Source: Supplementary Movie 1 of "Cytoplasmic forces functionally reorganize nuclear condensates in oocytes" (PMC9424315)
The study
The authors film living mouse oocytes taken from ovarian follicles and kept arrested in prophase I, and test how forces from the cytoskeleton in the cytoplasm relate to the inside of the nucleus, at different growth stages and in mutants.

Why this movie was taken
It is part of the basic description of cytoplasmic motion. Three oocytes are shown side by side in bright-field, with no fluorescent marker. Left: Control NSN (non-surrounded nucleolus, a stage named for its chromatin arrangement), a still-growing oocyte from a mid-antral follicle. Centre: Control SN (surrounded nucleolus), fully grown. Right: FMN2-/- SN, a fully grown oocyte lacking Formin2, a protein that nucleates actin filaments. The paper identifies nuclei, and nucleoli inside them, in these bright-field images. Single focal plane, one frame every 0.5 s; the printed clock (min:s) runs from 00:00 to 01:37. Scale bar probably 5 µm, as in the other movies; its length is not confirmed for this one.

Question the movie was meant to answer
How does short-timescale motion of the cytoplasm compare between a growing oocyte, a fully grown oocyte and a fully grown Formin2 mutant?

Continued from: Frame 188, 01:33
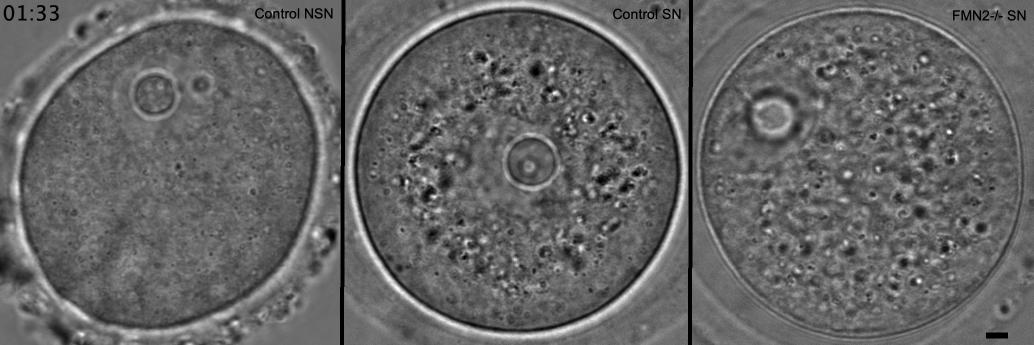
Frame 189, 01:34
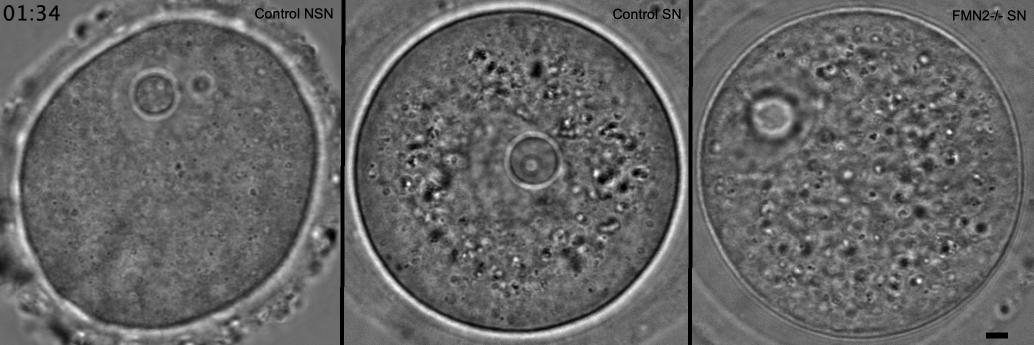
The fully grown control again appears redrawn across its whole cytoplasm within one half-second step, and its nucleolus appears about 0.6 µm away with a sharper nuclear border above it. This image is not new: it matches the odd frame at 00:08 almost exactly, organelle for organelle, although 86 s separate them. In this cell nothing else stays that similar for more than about half a second, so the two must be neighbouring moments of one recording, placed out of order in this panel.

The matching image has also grown more similar to the ordinary frames as the movie has run, so both probably come from a time later than this. The abrupt change therefore says nothing about a burst of stirring or a sudden nucleolar step, and should be left out of any measure of motion.

The cell edge stays put, and the growing oocyte and mutant run on without a break. Apart from this image, the system shows no change from the slow stirring of the preceding seconds.

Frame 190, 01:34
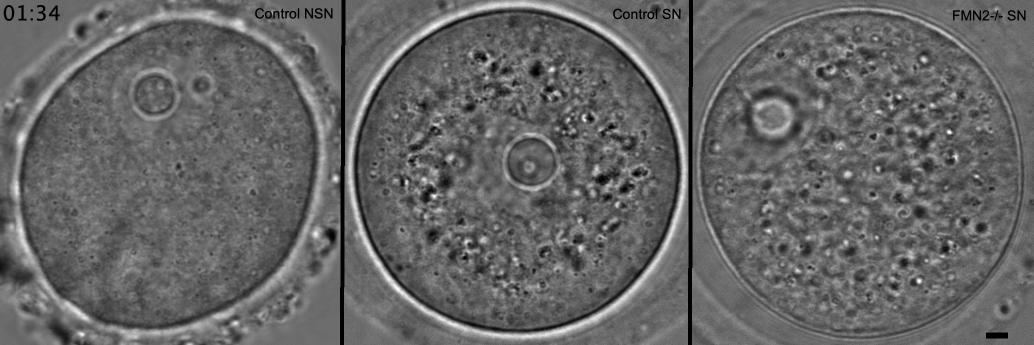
The fully grown control is back at once in the layout it had at 01:33. The dark body farthest above the nucleus, the cluster with its bright partner, the loose bright granules beside the nucleolus and the compact refractile organelle next to them all reappear in place, and the nuclear border is as faint as before. The nucleolus lies within about 0.05 µm of where it was, so it neither jumped nor was pushed.

The image in between was thus a single out-of-order frame, as at 00:08, rather than an event in the cell. Across it, the control's organelles differ by no more than one second of ordinary stirring would produce.

The growing oocyte and mutant show no interruption. The comparison between the cells therefore rests on the continuous stretches, which cover nearly the whole movie: in them the mutant's granules stay matchable while those of the growing and fully grown controls keep moving.

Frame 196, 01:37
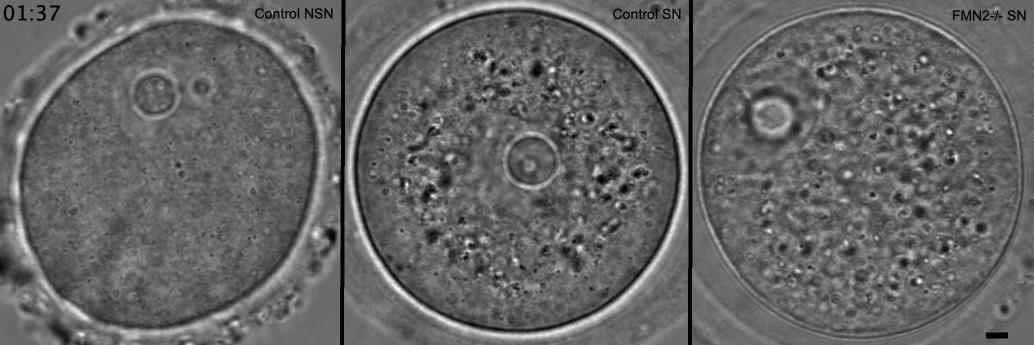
The fully grown control carries on its slow, local stirring. Over about three seconds, the dark body farthest above the nucleus, the bright granules beside the nucleolus and their compact refractile neighbour all stay matchable, with only modest changes in form, and the dark smear just below the nucleolus softens. The nucleolus moves about 0.25 µm, continuing away from its starting place; it now lies about 1 µm from where it was at 00:00, in a cell whose edge has moved only about 0.1 µm.

The growing oocyte's companion nucleolus swings about 0.4 µm around the main one again, keeping its distance, and mutant granules keep their arrangement.

Across the movie, tracked granules move about 0.4 µm in 5 s in both the growing and the fully grown control, against about 0.13 µm in the mutant. This agrees with Formin2-dependent actin stirring, but one cell per condition in one plane cannot prove it. The growing oocyte clearly exceeds the mutant; its smaller granules prevent a fair ranking against the fully grown control.

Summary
In other work on mouse oocytes, Formin2 helps nucleate a cytoplasmic actin mesh which, with myosin V-driven vesicles, stirs the cytoplasm and centres the nucleus [PMC7054987]. Here organelles act as natural tracers of that motion.

The fully grown control remodels its organelle clusters piecemeal and steadily: neighbours change at different times over seconds, and by 01:37 little of the 00:00 pattern can be matched. Its nucleolus wanders continually, by about 0.3 µm per 7 s and about 1 µm overall. The two sudden changes, at 00:08 and 01:34, are not events: each is one out-of-order image in this panel, the two match each other, and the normal layout returns in the next frame. They probably come from shortly after the end of the movie.

The growing oocyte's fine granules also rearrange throughout, and its main nucleolus wanders as much as the control's. Its companion nucleolus swings about 1.5 µm around the main one by 00:46, at a steady distance of about 10.5 µm, and is nearly back by 01:30.

The mutant's granules stay almost fixed throughout, around an off-centre nucleolus that drifts about 0.6 µm.

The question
Largely yes for the mutant. Tracked granules move about 0.4 µm in 5 s in both controls and about 0.13 µm in the mutant, a value that includes measuring error. The granule pattern after 7 s correlates 0.69-0.78 in the fully grown control, 0.59-0.66 in the growing oocyte and 0.97 in the mutant. The difference holds in every interval and when only coarse structure is compared. It fits Formin2-dependent stirring.

Between growing and fully grown controls, no clear difference is seen. The authors describe stirring as increasing with growth; this pair alone does not show it. The growing oocyte's smaller granules are moved farther by the same forces and leave focus sooner, so they could hide such an increase. One cell per condition and one plane prevent a firm rate or cause. Injected beads of one size, tracked in several oocytes, would be needed.

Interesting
1. The fully grown control gathers organelles into coarse clusters, whereas the mutant's are more scattered. Formin2-dependent actin may help cluster them, or focus and cell variation may explain it. Low to moderate confidence. Label mitochondria and vesicles in three dimensions, then restore Formin2 in mutants.

2. The growing oocyte's companion nucleolus swings about 9° around the main one and back without changing its distance. The nuclear interior may turn or shear back and forth under cytoplasmic pushes. High confidence in the movement, low in the cause. Image nucleoli, chromatin and nuclear envelope in fast z-stacks, with and without actin disruption.

3. The mutant's nucleolus drifts about 0.6 µm, mostly between 00:28 and 00:55, while granules beside it stay within about 0.1 µm. Movement inside the nucleus, residual microtubule forces or a tilt could explain it. Moderate confidence in the movement, low in the cause. Track nucleolus and envelope together after depolymerising microtubules.

4. The control's nucleolus carries a pale inner body, perhaps a cavity, that stays within roughly 0.5 µm of one relative place while the nucleolus travels farther. The two may be mechanically coupled, as in a stiff or very viscous nucleolus. Moderate confidence in the joint movement, low in the mechanism. Track both in three dimensions, with photobleaching of nucleolar proteins.

